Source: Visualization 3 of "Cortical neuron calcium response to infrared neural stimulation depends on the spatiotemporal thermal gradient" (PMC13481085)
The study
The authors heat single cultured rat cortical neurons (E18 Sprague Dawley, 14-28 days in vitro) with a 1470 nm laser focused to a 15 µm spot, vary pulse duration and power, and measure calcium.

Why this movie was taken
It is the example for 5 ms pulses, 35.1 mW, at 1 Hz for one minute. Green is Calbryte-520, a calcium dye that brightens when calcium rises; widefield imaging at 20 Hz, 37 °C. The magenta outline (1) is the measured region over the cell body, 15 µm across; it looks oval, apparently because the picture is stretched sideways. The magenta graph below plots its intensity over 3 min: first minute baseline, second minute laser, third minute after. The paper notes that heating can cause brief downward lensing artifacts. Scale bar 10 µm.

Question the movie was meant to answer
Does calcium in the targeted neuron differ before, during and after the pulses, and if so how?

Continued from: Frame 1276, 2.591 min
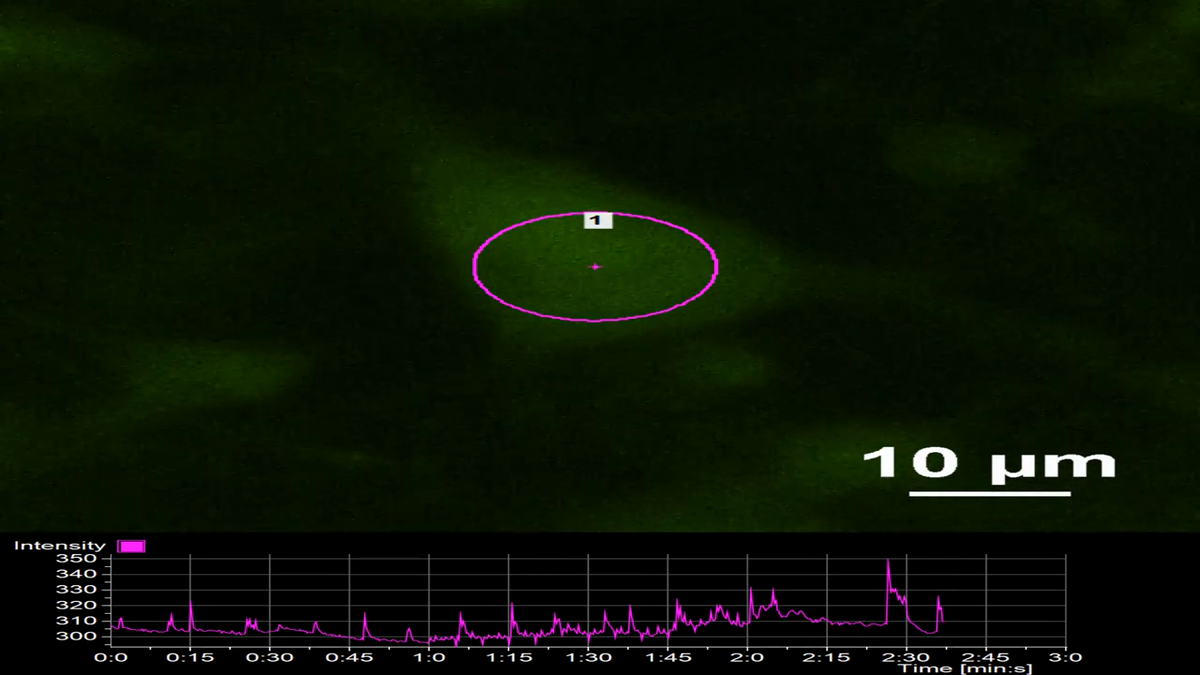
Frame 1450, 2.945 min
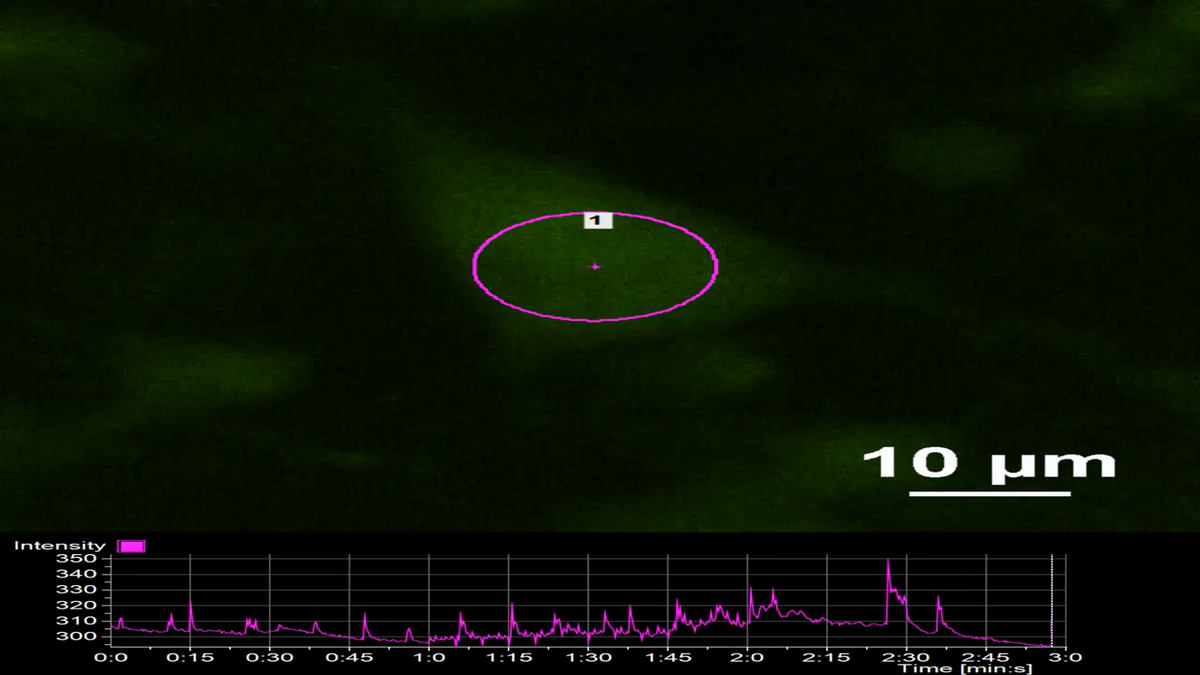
The neuron clears its last burst, and the network falls silent for about 20 s. Calcium slides from about 309 to near 300 within a few seconds, then sinks smoothly to about 293-294, the lowest level so far.

The raised level after the pulses has largely faded, which argues against runaway calcium overload or gross membrane damage. It may not be fully gone. Since just before the laser, the neighbours and the cell's own dendrite base have dimmed by about a tenth, probably through bleaching, yet the middle of the heated soma is about as bright as it was then. Relative to its surroundings it is still lifted, so resting calcium there may remain slightly high, or some dye may have shifted within the soma.

This is the second long pause since the pulses ended, and again the whole field is quiet, so it reflects the network rather than this cell alone. Synaptic depletion after strong bursts could cause it, but in other cultures burst rates change over minutes without treatment (PMC1420316). Meanwhile another body at the edge of the field slowly brightens by about a quarter, unlike a burst; it could be a glial calcium rise or a shift in focus.

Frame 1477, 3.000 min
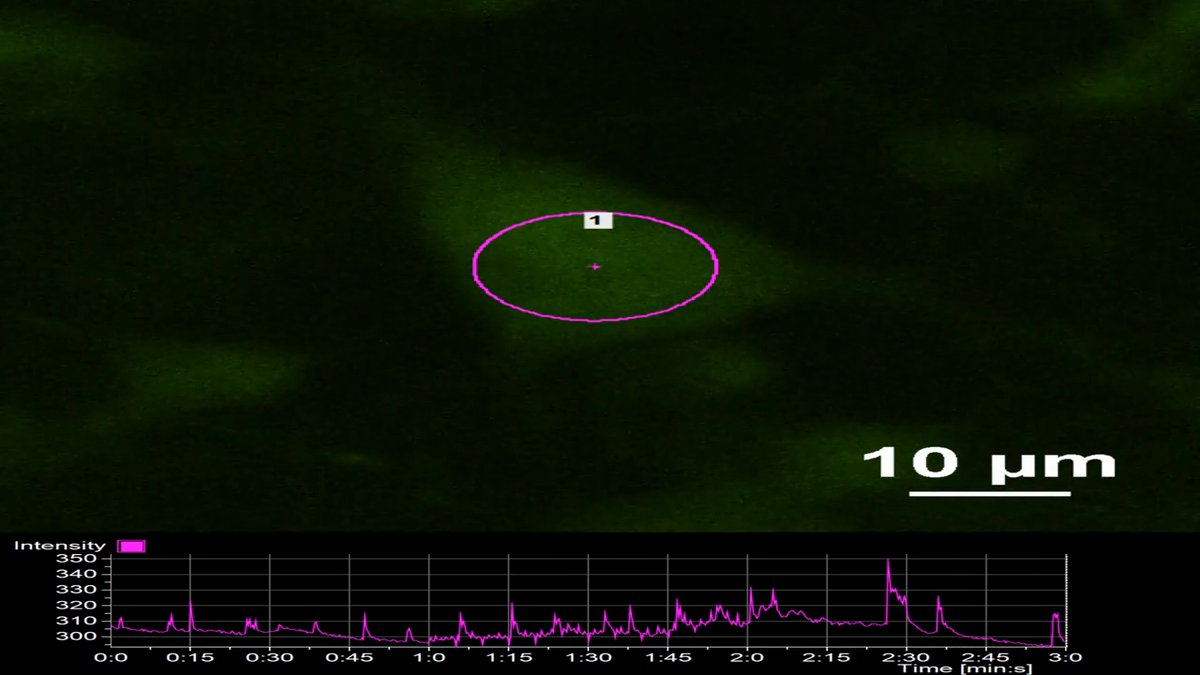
The network ends its second long pause with one more burst, and the neuron can still respond a minute after the pulses. Calcium climbs from about 293 to 315 near 2:58, stays high for roughly a second with a brief dip between two peaks, then falls to about 297 by the end. The double peak probably reflects two spike groups. The neighbours and the spaces between cells brighten with it, nearly as much as the soma, so the burst is shared and the low resting signal does not mean a failing cell or dye.

Calcium did differ between the three minutes, but in two separable ways. Network bursts came at 4-10 s intervals before and during the pulses, without growing clearly across the field, then became sparse after about 2:05. Only the heated soma showed pulse-timed jitter and dips, a floor that rose during the pulses and peaked just after them, and a slow, perhaps incomplete return. Heating probably explains those local changes. Whether it also changed the network's later pauses stays open, because such rhythms vary on their own.

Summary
A cortical neuron keeps cytosolic calcium low with pumps and stores. Firing admits calcium through voltage-gated channels, and Calbryte-520 reports this indirectly. In the unheated first minute the culture already produced about eight network bursts, at gaps of 4-10 s: soma, neighbours and the spaces between them brightened together. Much of each rise measured over the soma is therefore light from out-of-focus neurites. The floor sank from about 306 to 297 as the whole field faded, probably by bleaching.

When pulses were due at 1:00, jitter and brief dips began in the heated soma, the dips falling every 5 s. Network bursts continued at about the same rate. The soma's floor crept to about 303 by 1:30 while its dendrite base and the neighbours kept fading. After 1:47 it rose steeply, reaching about 320 near 1:54.

After 2:00 the jitter stopped, but the soma's signal peaked at 331 twice, by 2:05, during two more network bursts, then relaxed slowly. The network paused about 22 s, burst most strongly (349) near 2:26 and again (325) at 2:36, fell silent for about 20 s, and burst at 2:58. The soma's signal sank to about 293, yet it stayed brighter relative to its surroundings than before the laser.

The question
Yes, with a caution about which changes belong to the neuron. The 0.640 min frame follows the strongest baseline burst, which lit the whole field; the 1.366 min frame shows bursts of the same shared kind under the laser. Bursts across the field did not grow clearly, though from about 1:23 several rose more in the heated soma than around it. Counting trace spikes alone would credit network activity to heating.

Confined to the heated soma were pulse-timed jitter and dips, and a rising floor, clear by the 1.878 min frame and outlasting the pulses in the 2.037 min frame. The dips are probably thermal lensing. The companion 50 ms recording shows the same 5 s pattern more strongly and the 0.5 ms recording does not, which supports a link to pulse energy. The floor rise lasted far longer than heat should, so it is probably cellular. By the 3.000 min frame it had mostly subsided. One cell without an unheated control cannot show that heating caused the later network pauses.

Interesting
1. The lift formed a disc about 8-10 µm wide in the middle of the soma, sparing the dendrite base, and peaked after the pulses. Store release, calcium leak, nuclear calcium or dye redistribution could do this. I am fairly sure it is local and not a general focus drift, but unsure of its cause. Thapsigargin, calcium-free medium, a calcium-insensitive dye and a nuclear marker would separate them. Related work in cortical neurons also found a raised somatic signal after infrared exposure in a reactive subset (PMC13557455).

2. The whole network paused about 20 s twice after the pulses, against a longest baseline gap of about 10 s, and a strong burst followed the first pause. Synaptic depletion could cause this, or the rhythm may drift by itself, as in other cultures (PMC1420316). Confidence that heating is responsible is low. Repeated sham and heated trials would test it.

3. In the burst near 2:26 one neighbour flashed sharply about a second after the rest. It may fire late in a recruitment sequence. I am confident of the delay but not of its cause. Imaging many cells faster, with and without glutamate receptor blockers, would show whether synapses impose it.

